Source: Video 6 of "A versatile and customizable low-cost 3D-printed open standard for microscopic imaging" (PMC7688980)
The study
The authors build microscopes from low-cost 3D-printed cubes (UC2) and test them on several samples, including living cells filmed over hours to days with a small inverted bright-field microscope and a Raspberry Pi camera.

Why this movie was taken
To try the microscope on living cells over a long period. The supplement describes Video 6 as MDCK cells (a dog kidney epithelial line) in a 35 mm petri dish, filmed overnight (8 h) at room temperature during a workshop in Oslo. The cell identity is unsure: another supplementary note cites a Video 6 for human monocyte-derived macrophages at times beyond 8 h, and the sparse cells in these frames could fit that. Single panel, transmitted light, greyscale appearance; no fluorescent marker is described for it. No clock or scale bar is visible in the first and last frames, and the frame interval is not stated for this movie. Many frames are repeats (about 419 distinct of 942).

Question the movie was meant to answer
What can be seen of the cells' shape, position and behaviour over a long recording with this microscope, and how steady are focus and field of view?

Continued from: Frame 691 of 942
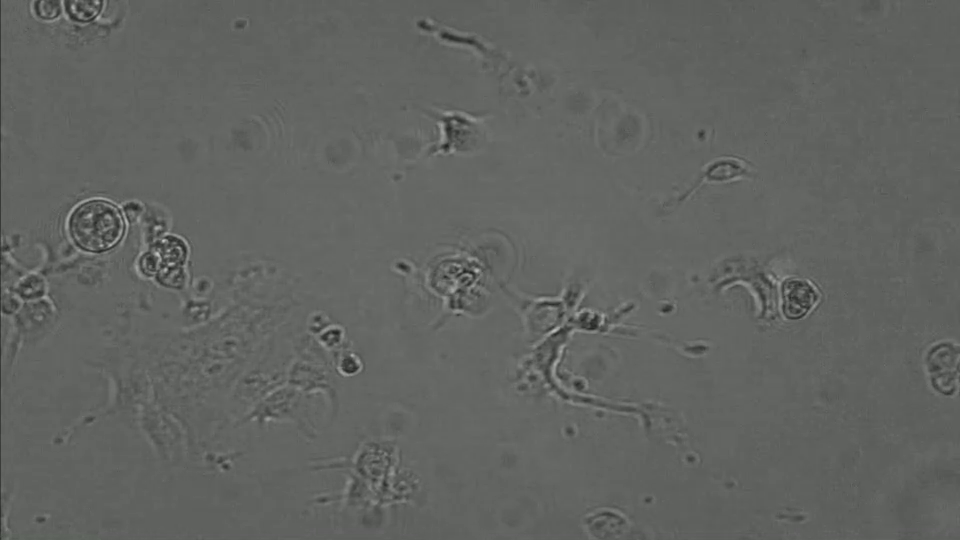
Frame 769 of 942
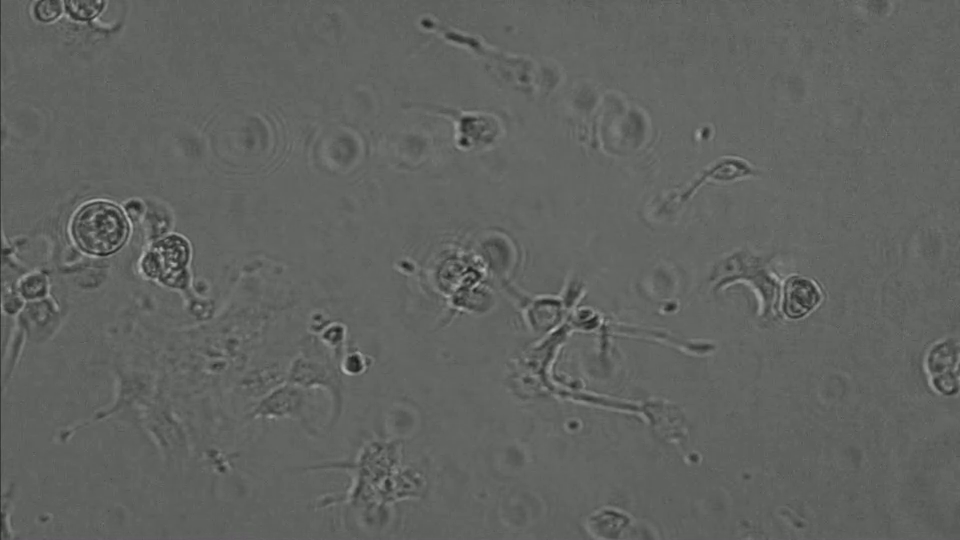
The cell beneath the upper spindle cell continues in the same direction, toward the right-hand spindle cell, and now pulls in one of its two rear tails. The lower tail shortens and is gone by the end, and the body moves forward, faster late on. It ends compact, with its dark granule low at the rear and a smooth rounded rim in front, while the upper rear tail remains and lengthens from a fixed spot on the dish. Release of one rear adhesion with contraction toward the front would explain the quicker advance; myosin II bundles are known to help retract the trailing edge in migrating cells (PMC3718327). The course does not reverse, so persistent, directed crawling is the best reading. The strand it crossed is no longer distinct, probably hidden by the body.

On the central cell, the rod beside the small round body swings from up and right, past the right process, to point downward by midway. I earlier read its tilt as attachments giving way; it is more likely the trapped strand pivoting in the medium. It remains outside the cell. Both long processes keep their tips.

The lobed cell and upper spindle cell hold position, and the right-hand spindle's clearer tail reflects focus.

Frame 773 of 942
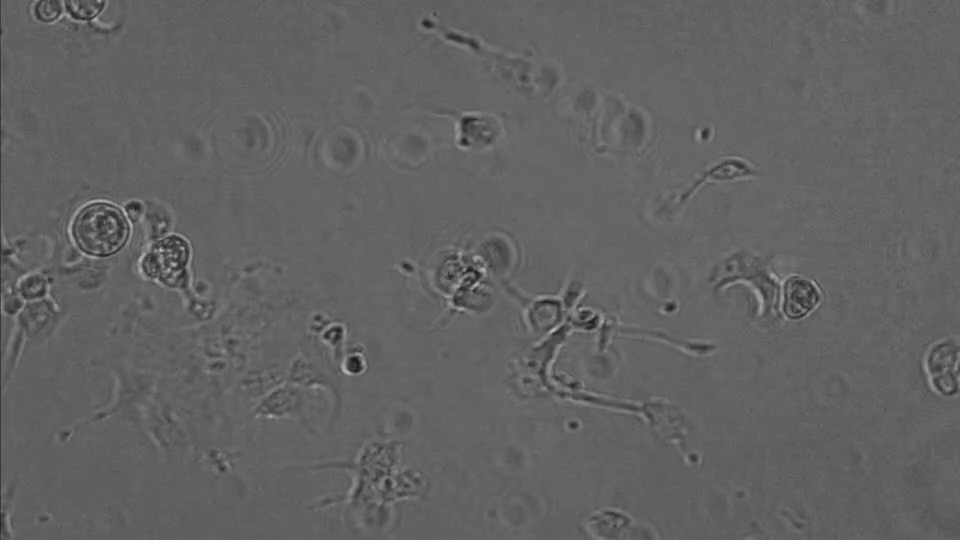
The attached cells hold their places over this very short interval, so there is no new crawling step to explain. A brief darkening across the middle of the field is an illumination change, not a cell response. The central cell's two long processes keep their tips, and the upper spindle and lobed cells hold position, so their adhesions persist.

The cell beneath the upper spindle cell looks slightly squarer. Its dark granule stands out less from its lower left corner, and its thin upper-left process is fainter toward the far end. Slight cortical contraction or tilting could do this, but the change is small enough for focus to explain, so I would not infer that the rear tether has released.

The rod on the central cell's right process tilts slightly, with its free end swinging toward the cell body. This continued pivoting fits a trapped strand moved by the medium, and it remains outside the cell.

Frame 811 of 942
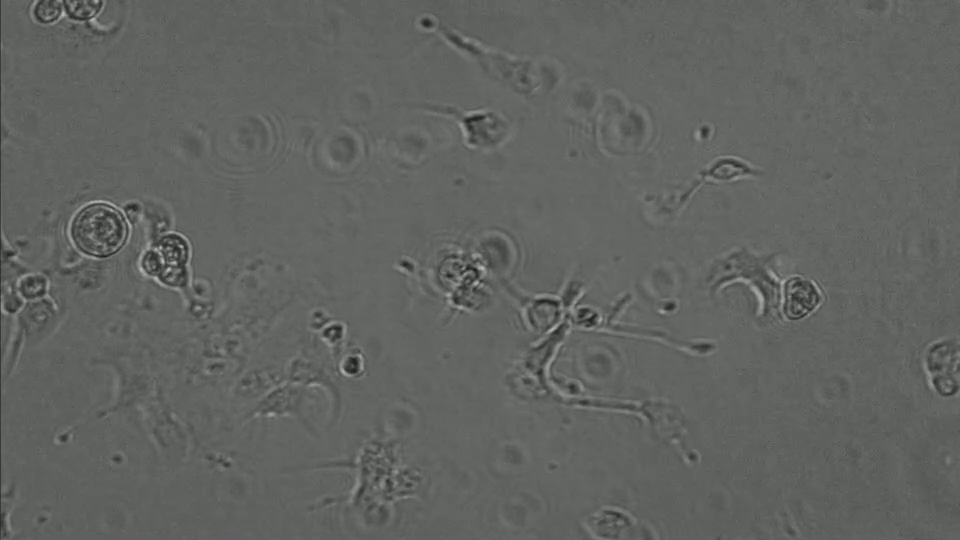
The cell beneath the upper spindle cell stays tethered at its upper left. Its body changes from a squat block to a teardrop, and the process now continues smoothly from a pointed corner of the body. The body edges slightly away from the process, so it is probably being stretched between that rear anchor and attachments on the other side. The process is also easier to see along its length, which argues against the tether having released, although sharper focus may contribute. The dark granule no longer sits clearly at its lower left, so the body may have tilted too.

The rod on the central cell's right process swings back by midway from pointing down to pointing up and right, then stays there. This reversal, while both long processes keep their tips, again fits a trapped strand pivoting in the medium.

Three round lobes stand out in the granular cell beside the large round one; blebbing remains possible, but focus has produced this before. The lobed cell keeps its contact and angle, and no engulfment or division is visible.

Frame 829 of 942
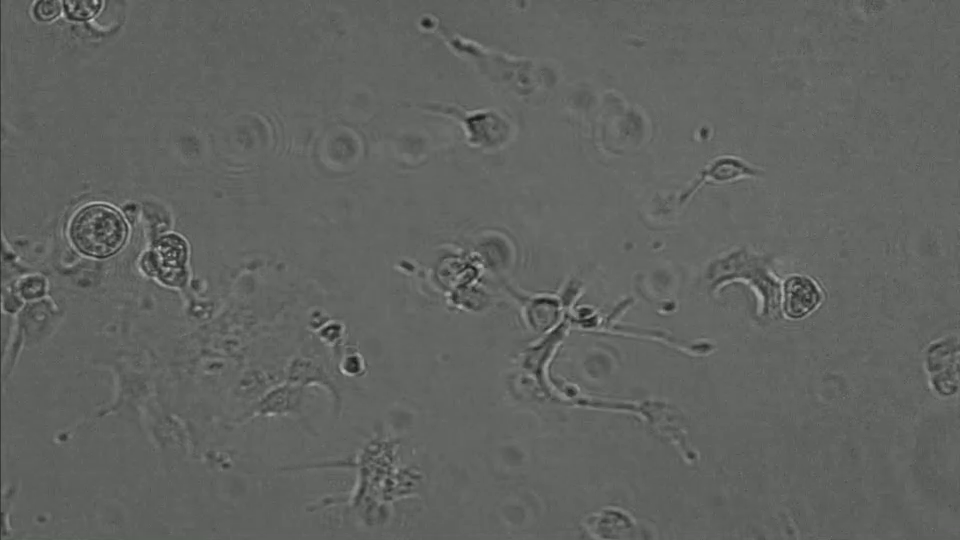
The attached cells change little over this short interval, and their adhesions appear to be under steady tension. The cell beneath the upper spindle cell keeps its teardrop body and creeps slightly further from the fixed end of its upper-left process, so its rear tether persists while the slow crawl continues. The central cell's long processes keep their tips, and the lobed cell keeps its angle. Brief darkenings early and late leave no shape change behind.

The vacuolated cell left of the central cell changes a little: its coarse inner loops give way by midway to a curved fold that then persists. The small round body on the central cell also becomes darker along one side. Slight tilting of loosely held material would explain both, but focus is shifting too. The lobes of the granular cell beside the large round one blur again, which further weakens blebbing as the explanation.

Small specks still change places in the open medium, while the rod stays put outside the central cell. No engulfment or division is visible.

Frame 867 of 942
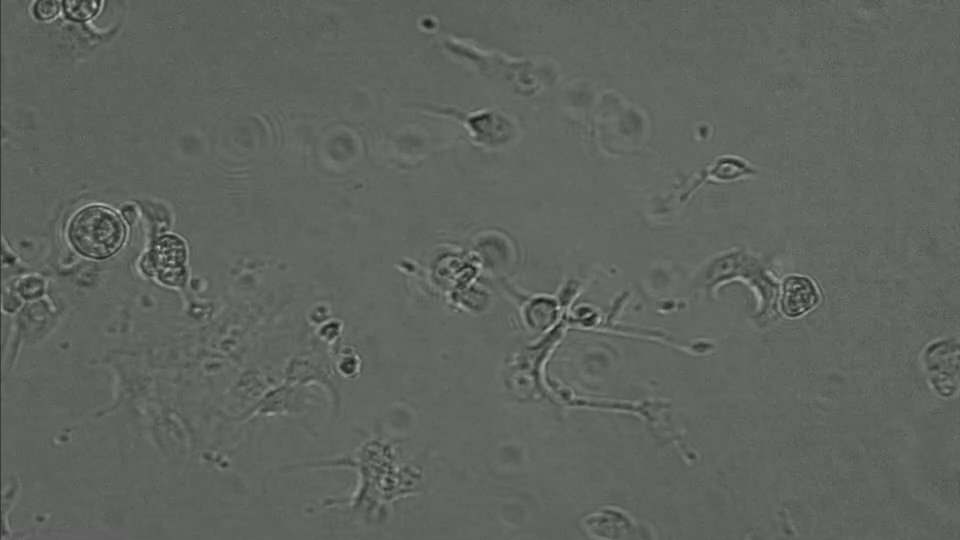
Most attached cells remain anchored and nearly still, so their adhesion turnover is too slow to detect here. The central cell's long processes keep their tips. The cell beneath the upper spindle cell holds its teardrop shape and edges forward by only a small fraction of its width, with the far end of its upper-left tether still fixed.

The lobed cell keeps its contact with its crescent-shaped neighbour while its pointed outer side gradually becomes blunter. Slight cortical rounding or tilting on its tether would fit, but the change is small and focus is shifting. The crescent keeps the smooth concave margin it has had since the doublet flattened, like a spread cell edge under tension between adhesions, and looks more strongly outlined than before.

The trapped rod pivots slightly more upright, remaining outside the central cell. Late on, a second speck appears beside the particle above its right process, probably by drifting in or by a paired particle turning. Thin edges at lower left fade, which fits defocus better than retraction. No engulfment or division is visible.

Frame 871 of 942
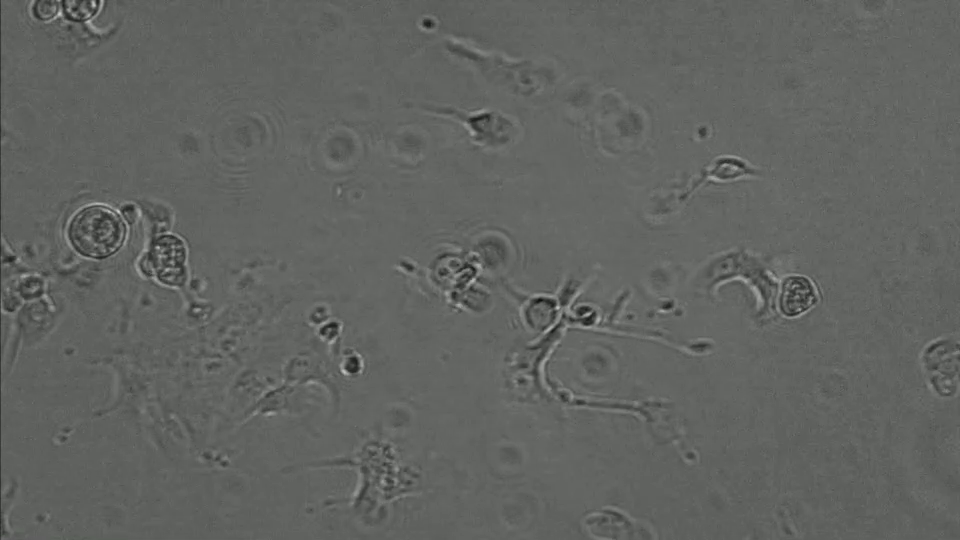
The attached cells hold their grip over this very short interval, with no new protrusion or retraction. A momentary loss of focus softens every cell, but the same outlines return almost at once, so this is not a contraction or rounding response. The cell beneath the upper spindle cell keeps its teardrop body and upper-left tether, the central cell's process tips stay put, and the lobed cell still touches the crescent-shaped cell. The right-hand spindle cell's tail looks more continuous while its body blurs, which again fits a persistent attachment whose visibility depends on focus.

The lower of the small dark bodies near the lower-left granular patch shifts slightly away from its partner, probably loosely held debris or a dying cell nudged by the medium. In the vacuolated cell left of the central cell, rounded inclusions look clearer again, so my earlier suggestion that it tilted is weaker and focus is the likelier cause. The trapped rod remains outside the central cell, and no engulfment or division is visible.

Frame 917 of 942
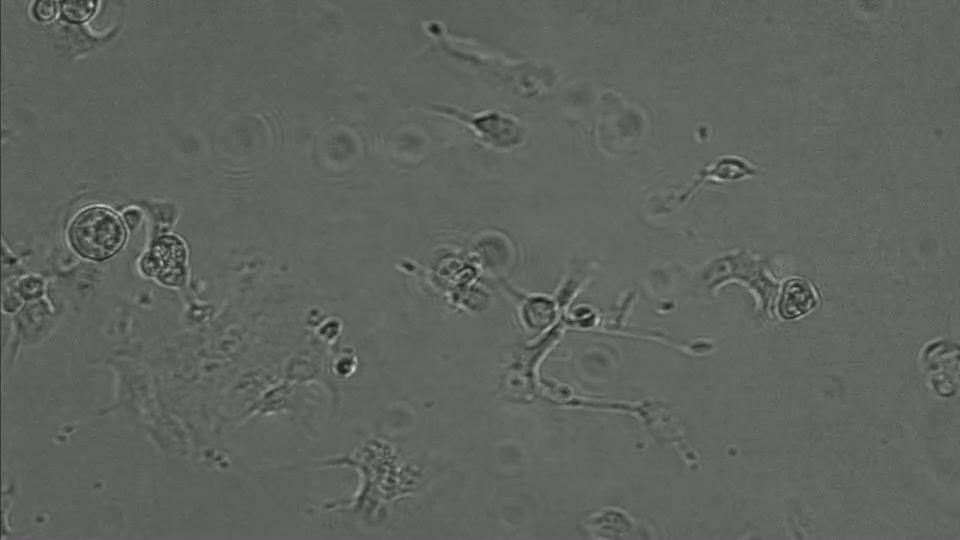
The cell beneath the upper spindle cell keeps moving slowly away from the fixed end of its upper-left tether. The body advances slightly and ends longer, more oval and better outlined, while the far end of the tether stays at the same spot on the dish and only its middle stretch changes in contrast. A crawling front pulling against a rear adhesion that still holds would explain this; sharper focus may exaggerate the body's outline.

The dark bead at the tip of the upper spindle cell's remaining process draws in toward the body, leaving a small pale trace outside it. It formed from that process earlier, so it is probably a retracting tip pulled by contraction, not a passing particle. Loose specks drift in the open medium as before, and no engulfment is visible.

The lower small dark body near the granular patch moves to one side and then back past its start, consistent with loosely held debris. The central cell's process tips and the lobed cell's contact hold.

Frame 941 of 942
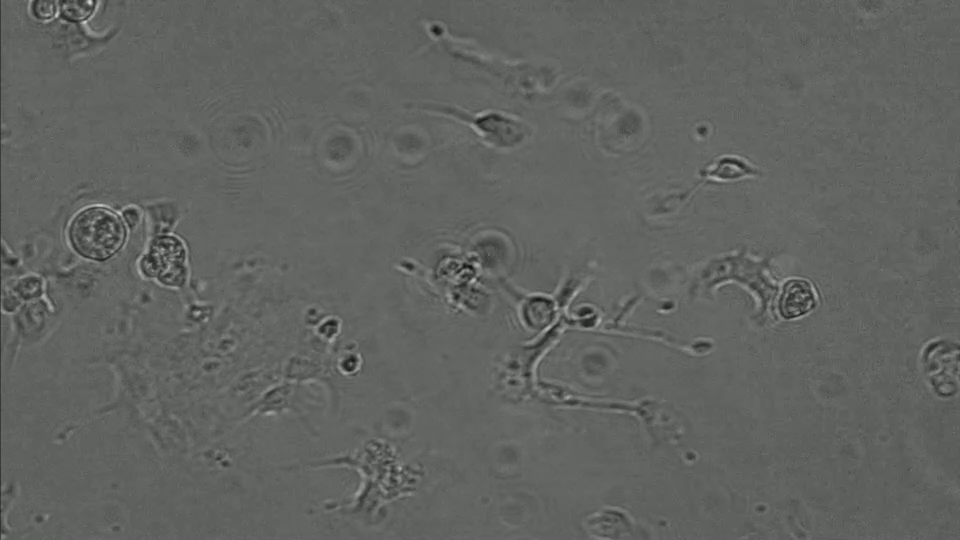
The cell beneath the upper spindle cell ends the recording still tethered. Its upper-left process becomes visible farther from the body, back to the same fixed spot, while the body creeps forward only slightly and tapers more smoothly into it. A fine process coming into focus is likelier than new extension, since other thin structures change contrast together. The persistent far anchor and slowly advancing body fit a crawling cell that has not yet released its rear.

Most other attached cells barely change. The central cell's process tips stay put, although its lower process loses contrast near the end, and the lobed cell keeps its contact with the crescent-shaped cell. The bead on the upper spindle cell's process moves slightly closer to the body. The lowest granular patch keeps its concave rear margin between two long tails. Slow adhesion turnover at room temperature probably contributes to this persistent grip.

Loose material remains mobile: a speck below the central cell drifts down and right, the small dark body near the granular patch rocks, and the trapped rod leans farther right. No clear division or engulfment is visible. The cells are labelled as MDCK, yet they end as solitary, varied shapes without an epithelial island, so low density, stress or poor attachment seems to have kept them apart.

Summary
Adherent cells hold a dish through integrin-based adhesions, and shape depends on actin protrusion balanced by myosin contraction. Here sparse, solitary cells, titled MDCK at room temperature, attached, remodelled and in a few cases crawled slowly. The interval is unstated, so times are frame numbers; if the images (103–941) span the stated 8 h, 100 frames is roughly an hour. Early on (103–205), rounded cells and debris shifted together, suggesting flow, while spread cells stayed anchored. Two rounded bodies then flattened (about 205–311): a smooth cell below the upper spindle cell, and a doublet that became a crescent with a concave edge. The smooth cell polarized and travelled in one direction, toward the right-hand spindle cell, from about 320 to the end, covering about three of its original diameters. It left two rear tails, pulled one in (725–761) and stayed tethered by the other. The upper spindle cell withdrew one arm, fast at first and then slowly (about 285–523), and absorbed the remaining fork by about 621. The central cell's lower body shifted steadily the opposite way and arched while the tips of its long processes stayed put. The lobed cell pivoted clockwise in one continuous swing (mainly 463–521), then settled against the crescent. No clear division or engulfment was visible.

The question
Largely answered for shape and position. Without labels, the microscope shows cell outlines, granules, thin processes and persistent anchor points (103, 377, 811, 941), and it resolves attachment (205–311), retraction (285–523) and directed crawling (377–941). The field is steady enough to follow the same cells throughout: from 415 on, fixed features shift by only about 1% of the image width. Focus is less steady: gradual shifts and brief blurs (205, 869) made processes seem to break or disappear, as in the central cell's right process at 521 and 573, so fine protrusion and blebbing are often ambiguous. Illumination also changed briefly (575, 771, 813, 827). Without a scale bar or stated interval, absolute speeds cannot be given. The title and supplement both name MDCK cells; shape alone would not have shown this, since no epithelial island forms.

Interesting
1. A cell that drifted as a sphere attached, polarized and then crawled steadily despite the cool conditions. In T cells, crawling nearly stops at 26 °C unless they have adapted to cold (PMC13147160). Confidence is high in the direction, moderate in active crawling as the cause. An actin label, with the same field filmed at room temperature and 37 °C, would test this.

2. The doublet's two halves separated by a cleft (151–205), then flattened into the crescent, whose edge persisted to 941. Spreading is much likelier than rupture; whether the halves were neighbours or daughters of an earlier division is open. A DNA dye and a viability dye would decide.

3. The vacuolated cell and the lowest granular patch also drew their rear margins the same way as the crawling cell (about 320–560 and 400–941), while the central cell's lower body moved the other way. Fixed tails and spots rule out stage drift; shared guidance, chance or traction through the dish are guesses. Tracking more cells would help.

4. The large round cell shifts early but remains round, without visible division, to the end. Ordinary mitosis seems unlikely over hours; arrest, death or poor attachment could explain it. Confidence is moderate that it stayed round, low on cause.

